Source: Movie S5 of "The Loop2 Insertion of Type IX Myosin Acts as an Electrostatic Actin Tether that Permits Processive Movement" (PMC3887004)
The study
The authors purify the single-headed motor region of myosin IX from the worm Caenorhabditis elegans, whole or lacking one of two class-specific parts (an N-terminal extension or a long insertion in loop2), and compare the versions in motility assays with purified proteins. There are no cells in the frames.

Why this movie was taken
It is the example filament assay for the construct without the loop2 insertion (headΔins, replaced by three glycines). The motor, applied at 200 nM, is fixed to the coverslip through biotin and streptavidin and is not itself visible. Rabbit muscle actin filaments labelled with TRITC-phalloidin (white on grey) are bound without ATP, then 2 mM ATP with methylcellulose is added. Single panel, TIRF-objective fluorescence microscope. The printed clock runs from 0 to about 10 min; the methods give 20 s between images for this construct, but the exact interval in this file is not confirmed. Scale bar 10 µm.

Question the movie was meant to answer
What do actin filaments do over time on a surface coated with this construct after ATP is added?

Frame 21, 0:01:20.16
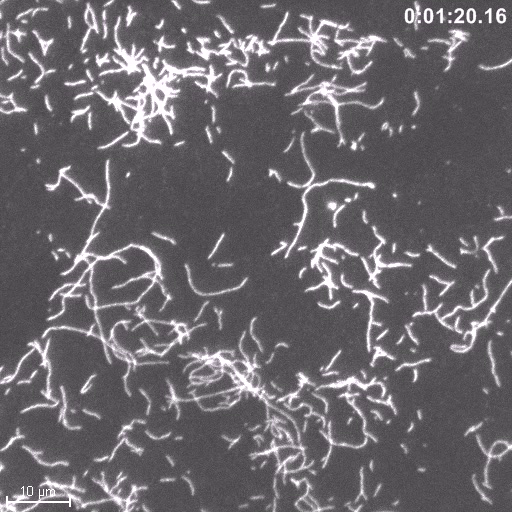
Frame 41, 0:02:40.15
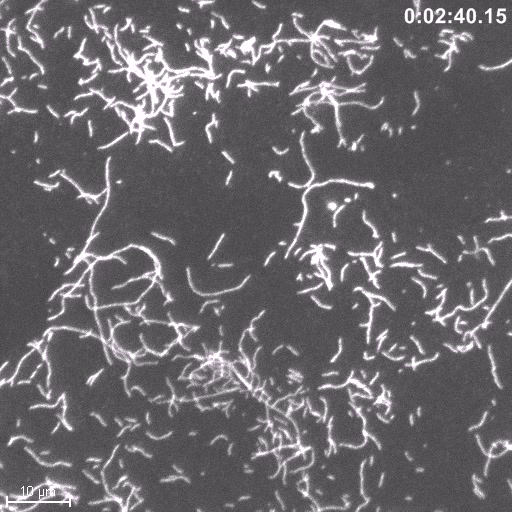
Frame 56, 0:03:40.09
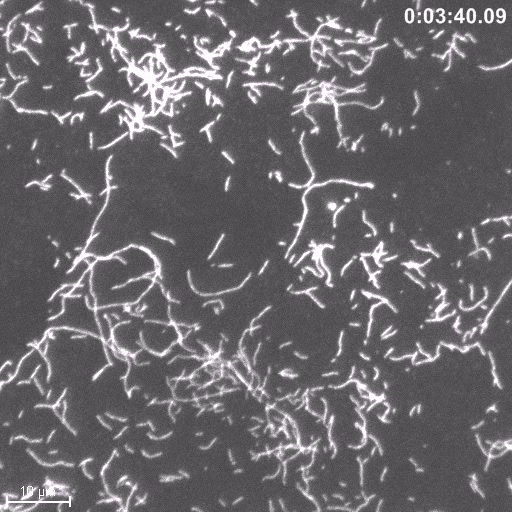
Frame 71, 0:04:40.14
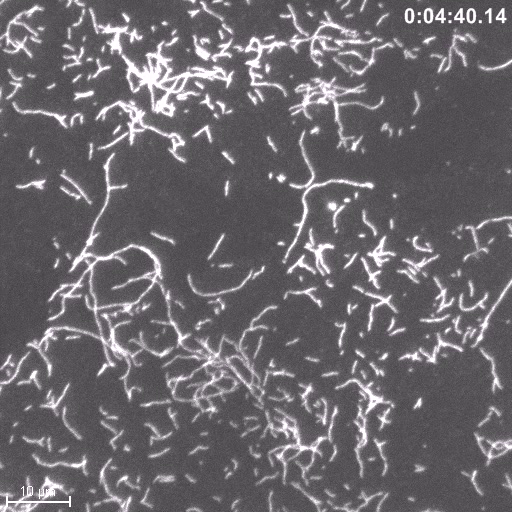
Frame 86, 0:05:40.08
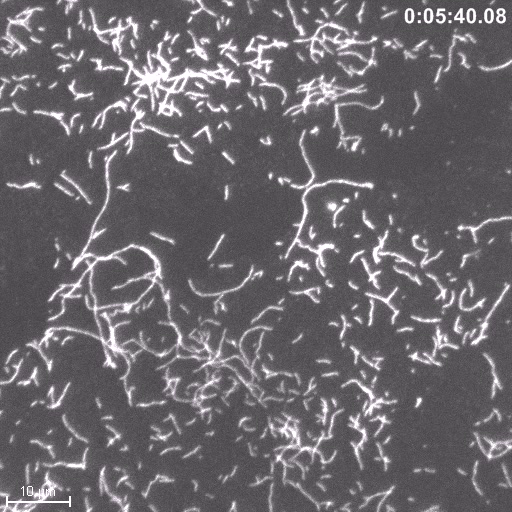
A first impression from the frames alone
An isolated arc apparently breaks in open space and its two pieces keep moving onward. The freed filament bends into an arc by 1:40-2:40 and appears as two short pieces by 3:20. The left piece then moves up and right for about four minutes at roughly 15-20 nm/s and nearly stops after about 8:00, while the other seems to move on to the right. No neighbour is visible to slide apart from, so this is cleaner evidence of breakage than events inside networks. If both pieces keep the parent's direction, that is an internal polarity test, because fragments of one filament must share polarity. Separation is seen; breakage and inherited direction are inferred, and the second piece is tracked less securely.

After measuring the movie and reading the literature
Apparent filament break is two separate filaments
What looked like one bent actin filament snapping in open space is two already separate filaments, one trailing the other, that come close end to end and then glide apart.

First, what stays open: in the first image (frames 1-5) the two ends lie against a third filament and cannot be separated. A break before the clear record cannot be excluded, and no verified true break was available as a positive control.

The first reader proposed that a filament freed from the lower bundle bent into an arc, snapped in open space, and left two moving pieces that could test shared polarity. The pieces and their motion are real. The single parent is not seen in any resolved image.

The movie contains 31 distinct images about 20 s apart. Enlarged, the leading filament, about 2.3 µm long, is already free at frames 6-10, while the tip of a second is just emerging from the bundle. The second then follows it. A gap is present in 13 of 13 images from img1 to img13: it is 5-7 px at first, narrows to about 4-6 px, and opens to nearly 16 px. Light across it stays below a fifth of the fainter filament's peak over img1-9, whereas the same test within one filament gives nearly full brightness.

A splitting parent should lose length and light. Neither piece shows a step, though both brighten slowly as they cross the field. At six of six matched positions the leader is 1.22-1.47 times brighter per length. These are repeats on one pair. A baseline shows halves of single objects reach 1.22 in 19% of 75 and 1.35 in 2.7%, and 14 neighbour pairs never reach 1.35. Brightness therefore supports two filaments only modestly; the gap history carries the argument.

The reader's motion estimate roughly holds: the rear piece averages about 21 nm/s and nearly stops after 7:20; the front moves at 15-39 nm/s, against a published mean of 14.5 nm/s. Since no parent is seen, shared direction says nothing about inherited polarity.

One quantified case in Movie S3 shows the trap: a small filament joins a larger one and leaves with intensities 2985 + 13972, merged 16983, then 2987 + 13940. A similar sequence occurs near this event in Movie S5. So conserved intensity at a split does not by itself prove breakage. An automatic search listed more splits, but most were not inspected, and real breaks may be among them.

Why the leader turned and the follower slowed was not tested. The paper does not discuss breakage in the text or figures viewed. Breakage of gliding actin is well known with muscle myosin. I score this as not real.

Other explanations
1. One arc breaks in open space between 1:40 and 3:20 (the first reader). About 1%. For: a smooth arc with front-first motion. Against: gap in 13 of 13 images from frames 6-10 on, lengths and intensities without a step.

2. One filament broke at or before img0, in or beside the bundle. About 7%. For: ends close and unresolved in img0, both leave in the same direction. Against: unequal brightness (1.22-1.47), which only 3-19% of single-object halves match at 1.35 and 1.22. Cannot be tested further: earlier images do not exist in this file.

3. A continuous filament whose middle is out of the evanescent field. About 1%. Against: the gap reopens to over 15 px with both pieces keeping their length.

4. Two overlapping filaments sliding apart. Below 1%. Against: no overlap seen in img1-13, and the front's intensity does not fall when they part.

5. Compression, bleaching, drift or splice artefact. Below 1%. Against: the pattern holds over 13 distinct images, drift about 1 px, static rod stable.

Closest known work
Nearest opened: PMC4995457 (selected passages), HMM gliding assay where actin filaments break stochastically after ATP. Same: gliding actin and the breakage idea. Differs: muscle HMM and real breakage. Nothing is left as new here, because the event is not a break.
PMC7948409 (selected passages opened): myosin-force fragmentation of gliding actin, enhanced by gelsolin.
PMC5489493 (selected passages opened): binary collisions and alignment of gliding actin filaments; closest in kind to filaments meeting and travelling together.
PMC3545444 (abstract only): myofilaments fragment membrane-bound actin.
PMC7522023 (abstract only): myosin 1b breaks Arp2/3 branches in gliding assays.

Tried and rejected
1. Nearby object splitting at img10-11 as a positive control (summed intensity ratio 0.99): rejected as a clean break, because a small piece is seen approaching and merging at img2-6.
2. Automatic search for isolated conserved splits: 27 in S5, 19 in S3, 4 in S4. Only 7, 7 and 4 were viewed as tiles; several are visibly crossing or V/T contacts parting, others were not resolved. Not used as a break count in either direction; real breaks may be among them.
3. An S3 split from that list proved to be join-then-part.
4. Separating the ends in img0: tried by threshold and raw pixels, not resolvable.
5. Brightness difference as proof of two filaments: weakened after the baseline, since 19% of single-object halves reach the lowest ratio and neighbours rarely reach the median one.

